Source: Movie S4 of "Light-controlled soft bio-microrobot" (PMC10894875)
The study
The authors work with the single-celled, flagellated alga Euglena gracilis (about 50 µm long, 9 µm wide), which they call an "Ebot". They test how blue light (450 nm LED) of different intensities and durations affects its swimming and shape, and whether it could be used as a soft microrobot.

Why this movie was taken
It belongs to the motion-control experiments. Cells swim in a PDMS microfluidic maze, whose walls appear as thin outlines. After a title card, two panels are shown side by side: left "With irradiation", right "Without irradiation". In the irradiated case the operator switches the light on and off; the LED lights the whole field of view. The working intensity described for steering is 3000 lx. A boxed label in each panel gives the light state ("Light off" in both panels at the end). No fluorescent marker is described; the blue line is a drawn trajectory of the followed cell. Other objects may be visible and are not identified. Scale bar 100 µm. No clock is printed and the frame interval is not stated.

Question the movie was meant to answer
What path does a cell take through the maze with and without light irradiation, and do the two differ?

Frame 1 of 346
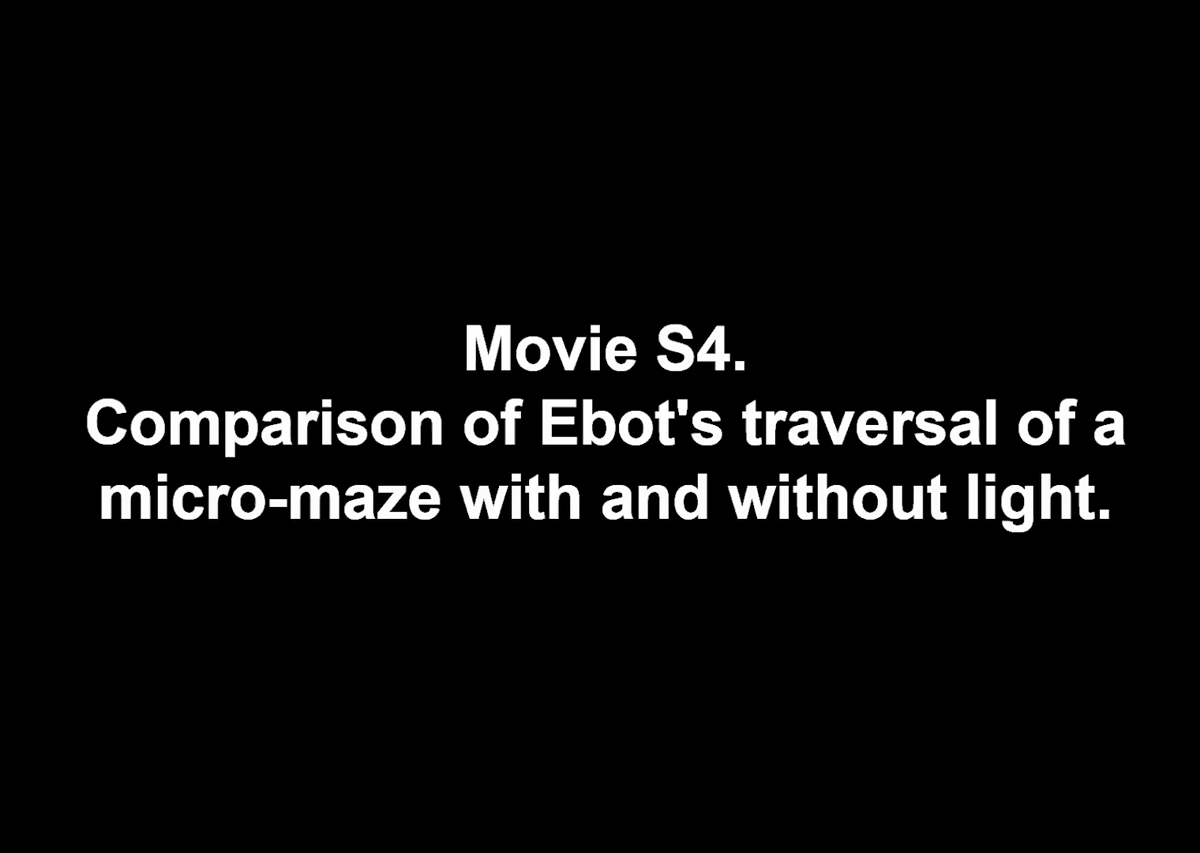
Each swimmer here is a single *Euglena gracilis* cell, driven by one long flagellum that emerges from a pocket at its front end. From other work, the beating flagellum moves the cell forward while the body rolls around its long axis, so it follows a helical path. Beside the flagellar base, the paraflagellar body holds a blue-light-activated adenylyl cyclase. Illumination raises cAMP there, and a sudden increase in light changes the flagellar beat so that the cell turns sharply or spins in place. The pigmented eyespot shades this sensor once per roll, helping the cell sense light direction. Beneath the membrane, sliding pellicle strips let the body bend and round up.

The LED lights the whole field, so it probably offers little directional cue within the maze. Any steering would then depend on when the operator triggers and releases the turning response. Without irradiation, spontaneous turns and encounters with the PDMS walls should shape the route. The experiment asks whether switching the light changes a cell's path compared with an unirradiated cell.

This frame is only the title card announcing that comparison. No cell or maze is visible yet, so neither swimming nor light response can be judged.

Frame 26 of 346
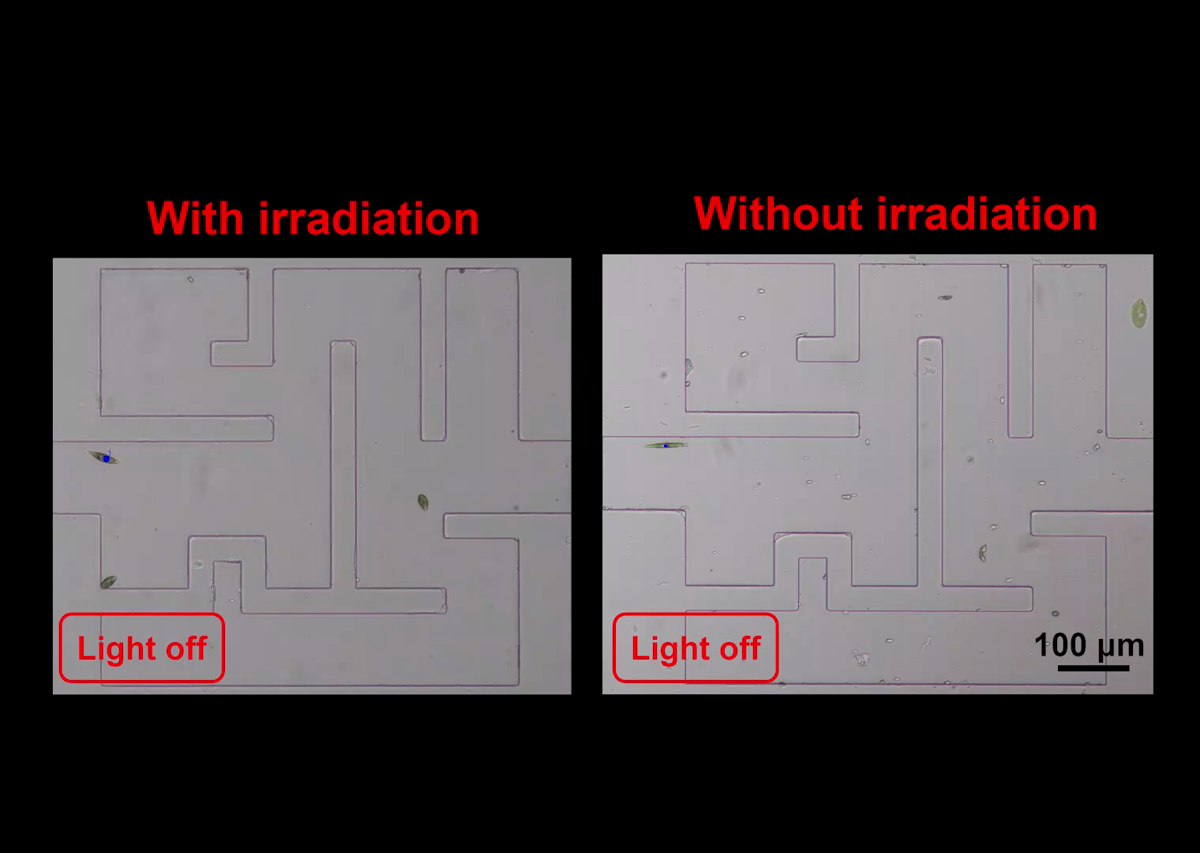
Both followed *Euglena* start in the same place, the entrance corridor on the maze's left, and in the same physiological state: light off and body stretched into a slender spindle. That is the shape of a forward-swimming cell, in which the pellicle strips hold the body long and narrow while the flagellum drives it. Chloroplasts give the bodies their green tint, but the flagella are not resolved. The unirradiated cell lies almost parallel to the nearby upper wall, while the other is tilted to it. From this still, neither speed nor which end leads can be read, as the drawn tracks have barely begun.

The irradiated-side maze also holds two short, compact dark bodies, and a broad green one sits outside the other maze. These are probably other *Euglena*, rounded up or resting, though they are not identified. With both lights off, the cells' differing angles reflect individual variation, so they say nothing yet about the light response.

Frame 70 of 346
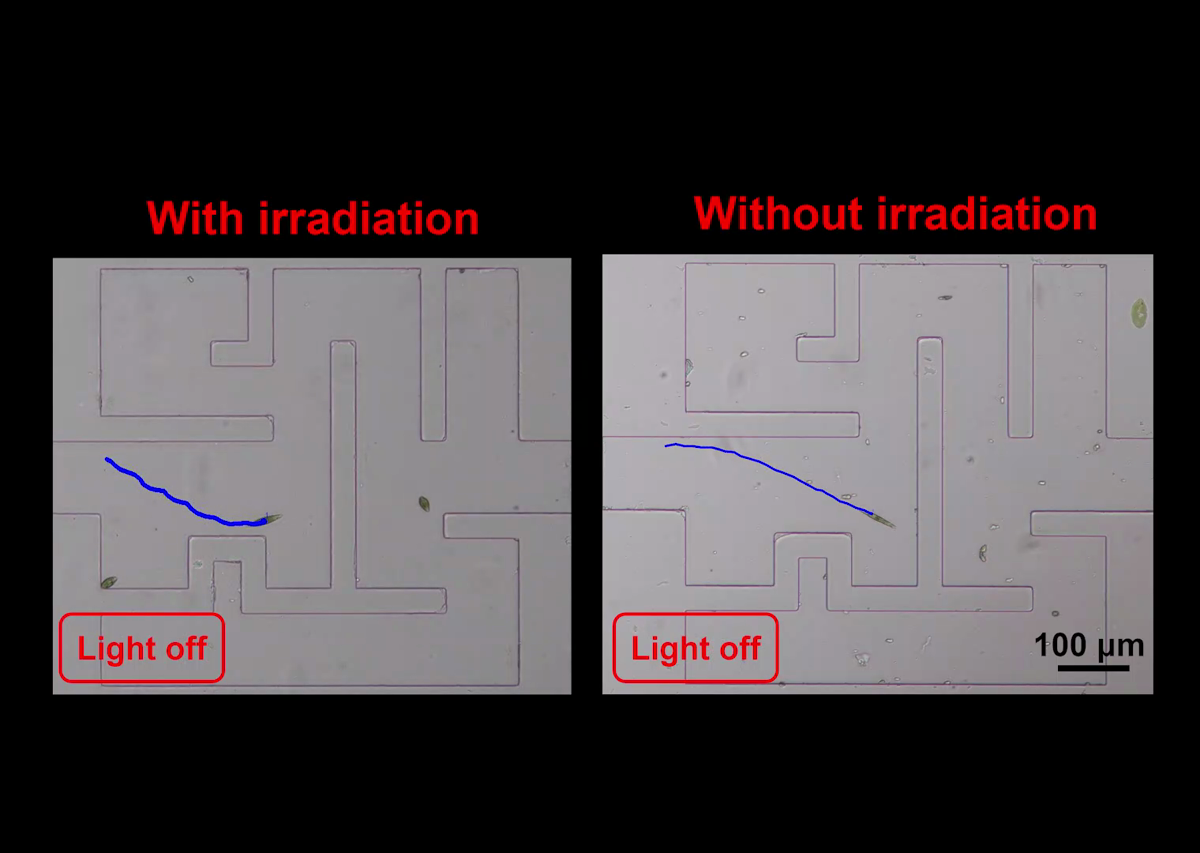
Both *Euglena* are swimming forward under their own power, with no blue light to steer them, while the other dark bodies stay put, so flow is not simply carrying them. The irradiated-side cell has covered roughly 250 µm and the control about 300 µm, both still slender. The first cell's track undulates about once per body length, as expected if the flagellum swings the front end around during each body roll, tracing a helix seen in projection. The control's smoother path suggests a tighter helix, or different tracking.

Both also turn gradually. The control veers from the upper wall toward the central barrier, while the other cell levels out above the small block and then tilts away from it. It makes no visible contact, so near-wall hydrodynamics, flagellar touch or spontaneous drift are all possible. These turns are a light-off baseline: gentle curves arise without photoactivation, so a light response would have to be more abrupt or consistently timed to illumination.

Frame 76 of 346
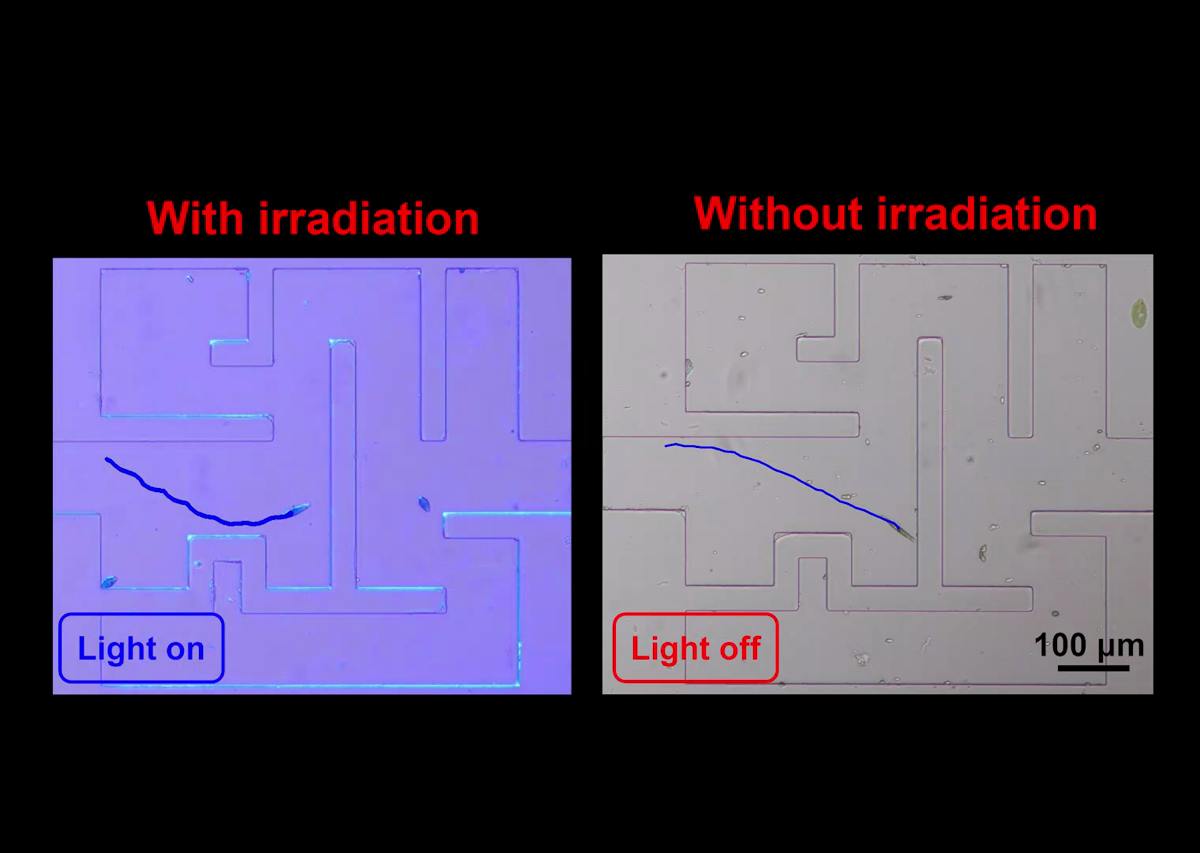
The irradiated-side *Euglena* has just received its first blue-light step but is still swimming as before, spindle-shaped and at a similar pace. The light reaches the field only in the latest frame, about 30 µm before its front end would meet the central barrier. Its body flattened out and then tilted again, but it rocked similarly before illumination, so this fits its helical swimming and is not yet a response. Cell and resting bodies alike look brighter, which is the LED tint rather than a change in the cells.

Inside, the paraflagellar body's cyclase is probably starting to make cAMP. Any altered flagellar beat has had at most about a frame to show, and pellicle rounding is not evident.

The unirradiated cell holds its straight course and brings its front end almost to the same barrier. Both now face a comparable obstacle, one under light and one left to near-wall mechanics and any touch response.

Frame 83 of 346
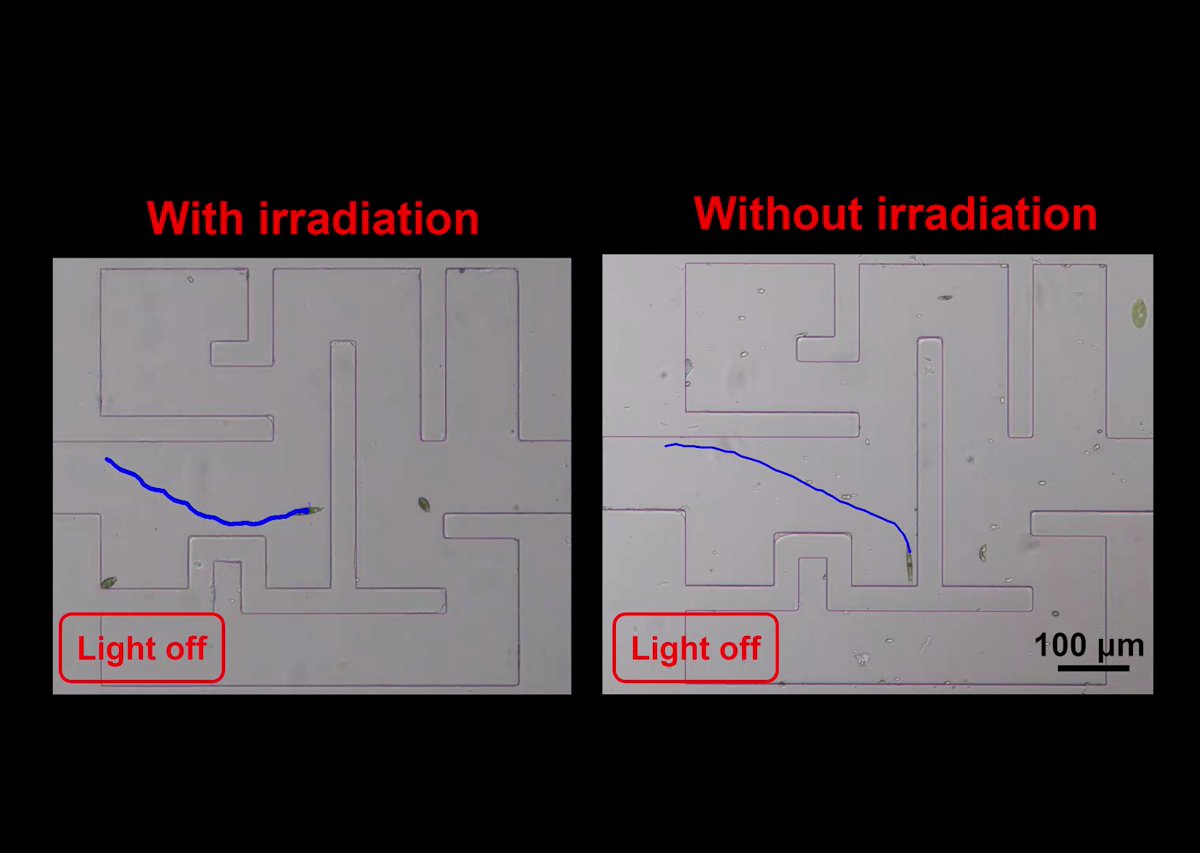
The unirradiated *Euglena* makes the sharper turn here, so the barrier, not light, is probably steering it. Its front end comes within about 6 µm of the wall, then its body swings roughly 50-60° to lie parallel and heads into the corner at nearly its earlier pace. Hydrodynamic or steric alignment could do this, as could flagellar touch, which is not resolved. This corrects my earlier baseline: near a wall, abrupt turns also arise without light, so abruptness alone cannot identify photoactivation.

The irradiated cell stays slender and levels its body, a tilt within its usual rocking. It gains only about 20 µm while the control gains about 40, perhaps a flagellar beat altered by cAMP, or drag from the barrier some 10 µm ahead. No sharp turn or rounding appears before the light goes off. In other work a sudden drop in light can also trigger turning, by a separate pathway, so the next moves may reflect either step.

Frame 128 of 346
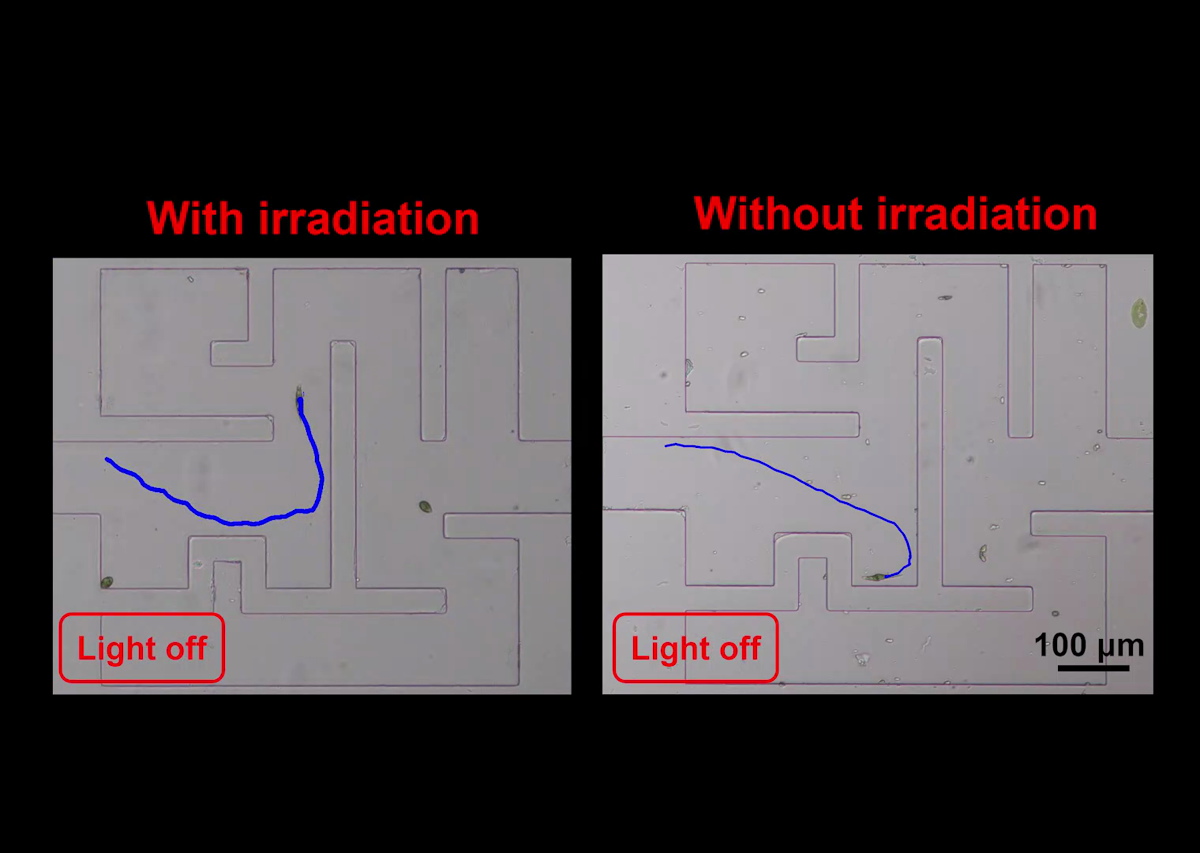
The irradiated *Euglena* now turns toward the open passage, but only after its light is off. It makes almost no headway for about eight frames in the dark. In other work cells freeze briefly when strong blue light ends (PMC5325543), so this pause may belong to the light-off step. It then edges up until its front is only 2-3 µm from the barrier, swings roughly 45°, lines up with the wall and veers off it, resuming about 5 µm per frame after a total turn of some 100°. Lingering cAMP, a light-off response or flagellar contact with the wall could each have redirected the beat. Staying spindle-shaped, it shows no strong pellicle rounding.

The unirradiated cell reaches the corner and stalls far longer, shifting its angle without advancing. Its body then bows and swells in the middle, probably by pellicle sliding, as it turns about 90° away from the barrier, and it swims along the floor into the pocket beside the small block, still fuller than before. Probably its flagellum kept pushing it into the corner until reorientation freed it.

Since the control also stalls and turns at walls, the irradiated cell's stall is weak evidence for light. The routes have diverged, but one encounter each cannot separate photoactivation from approach angle.

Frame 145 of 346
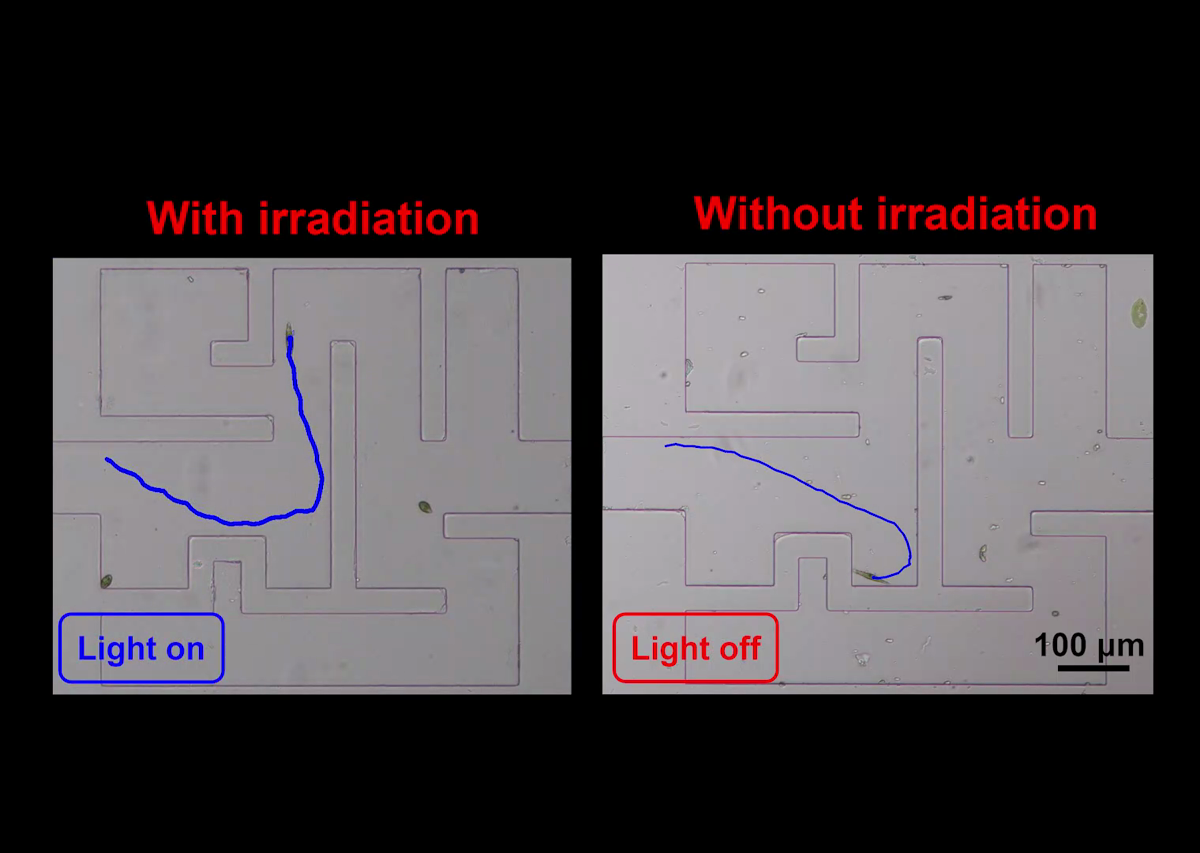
The irradiated-side *Euglena* is cruising in the dark again, so whatever stalled and turned it at the barrier has passed. It covers about 85 µm at a fairly steady 5 µm per frame, nearly straight up the passage. Its slender body rocks from tilted to upright as expected for helical rolling, and no pellicle rounding appears. The label switches to "on" in the latest frame, but the LED has not yet reached the field, with the cell some 20 µm from the wall alongside it and about 75 µm short of the wall ahead. Nothing here is yet a response, but the front end has more open water than at the first step, so a prompt turn would be harder to blame on contact.

The unirradiated cell gains little ground before stalling with its front end almost at the small block. Finally its front tilts up along the block's side. Probably its flagellum still beats while the wall blocks progress, though resting is possible; this second stall shows again that walls alone can hold a cell.

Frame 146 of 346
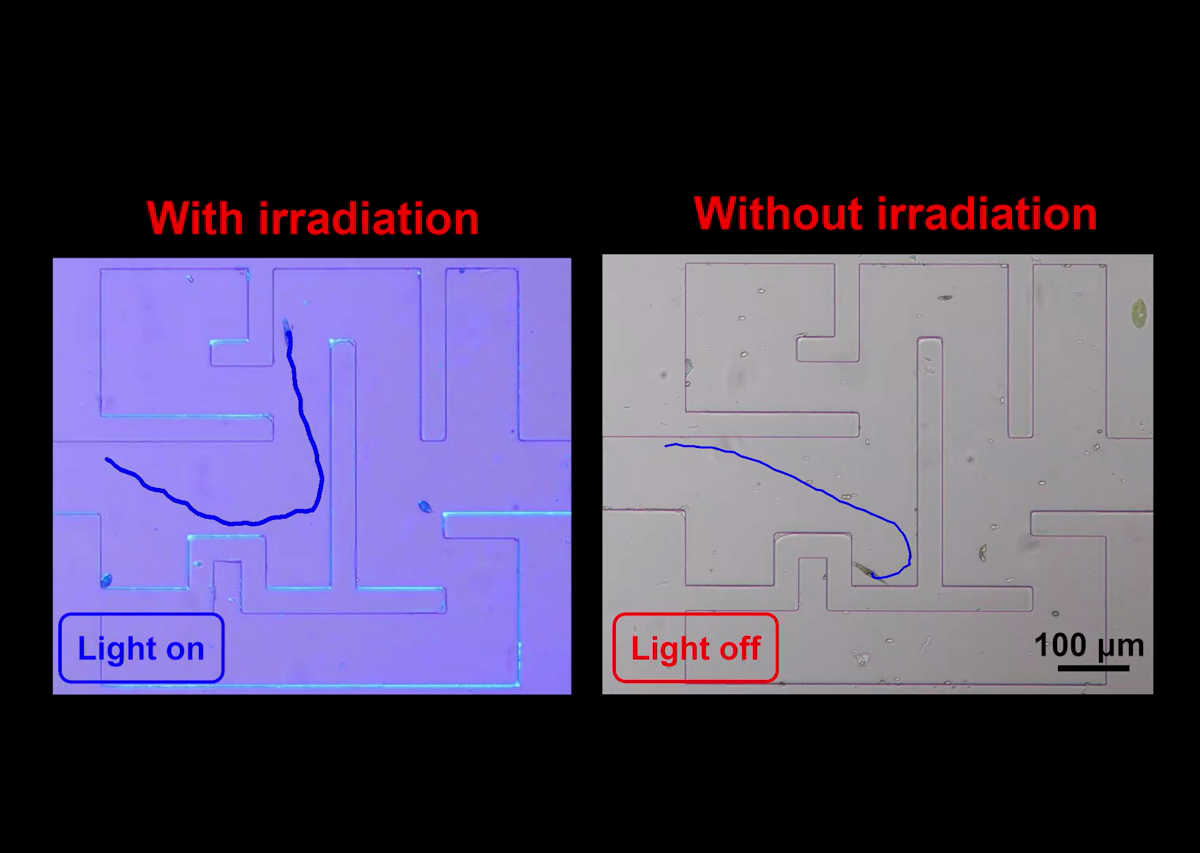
The irradiated-side *Euglena* has only now received its second blue-light step, and it is still swimming as it did in the dark. The cell advances about another 5 µm along the passage, still slender, with a slight tilt toward the nearby wall that is within its usual rocking. Its photoactivated cyclase is probably just beginning to raise cAMP, too early for an altered flagellar beat to show in its path. With about 70 µm of open water ahead, the next frames remain a cleaner test than the first step. The compact bodies change in tint but not in shape or position, so light has not set them moving.

The unirradiated cell pivots more steeply up the small block's side with little net advance. Probably its beating flagellum is levering it free of the wall, a reorientation that needs no light.

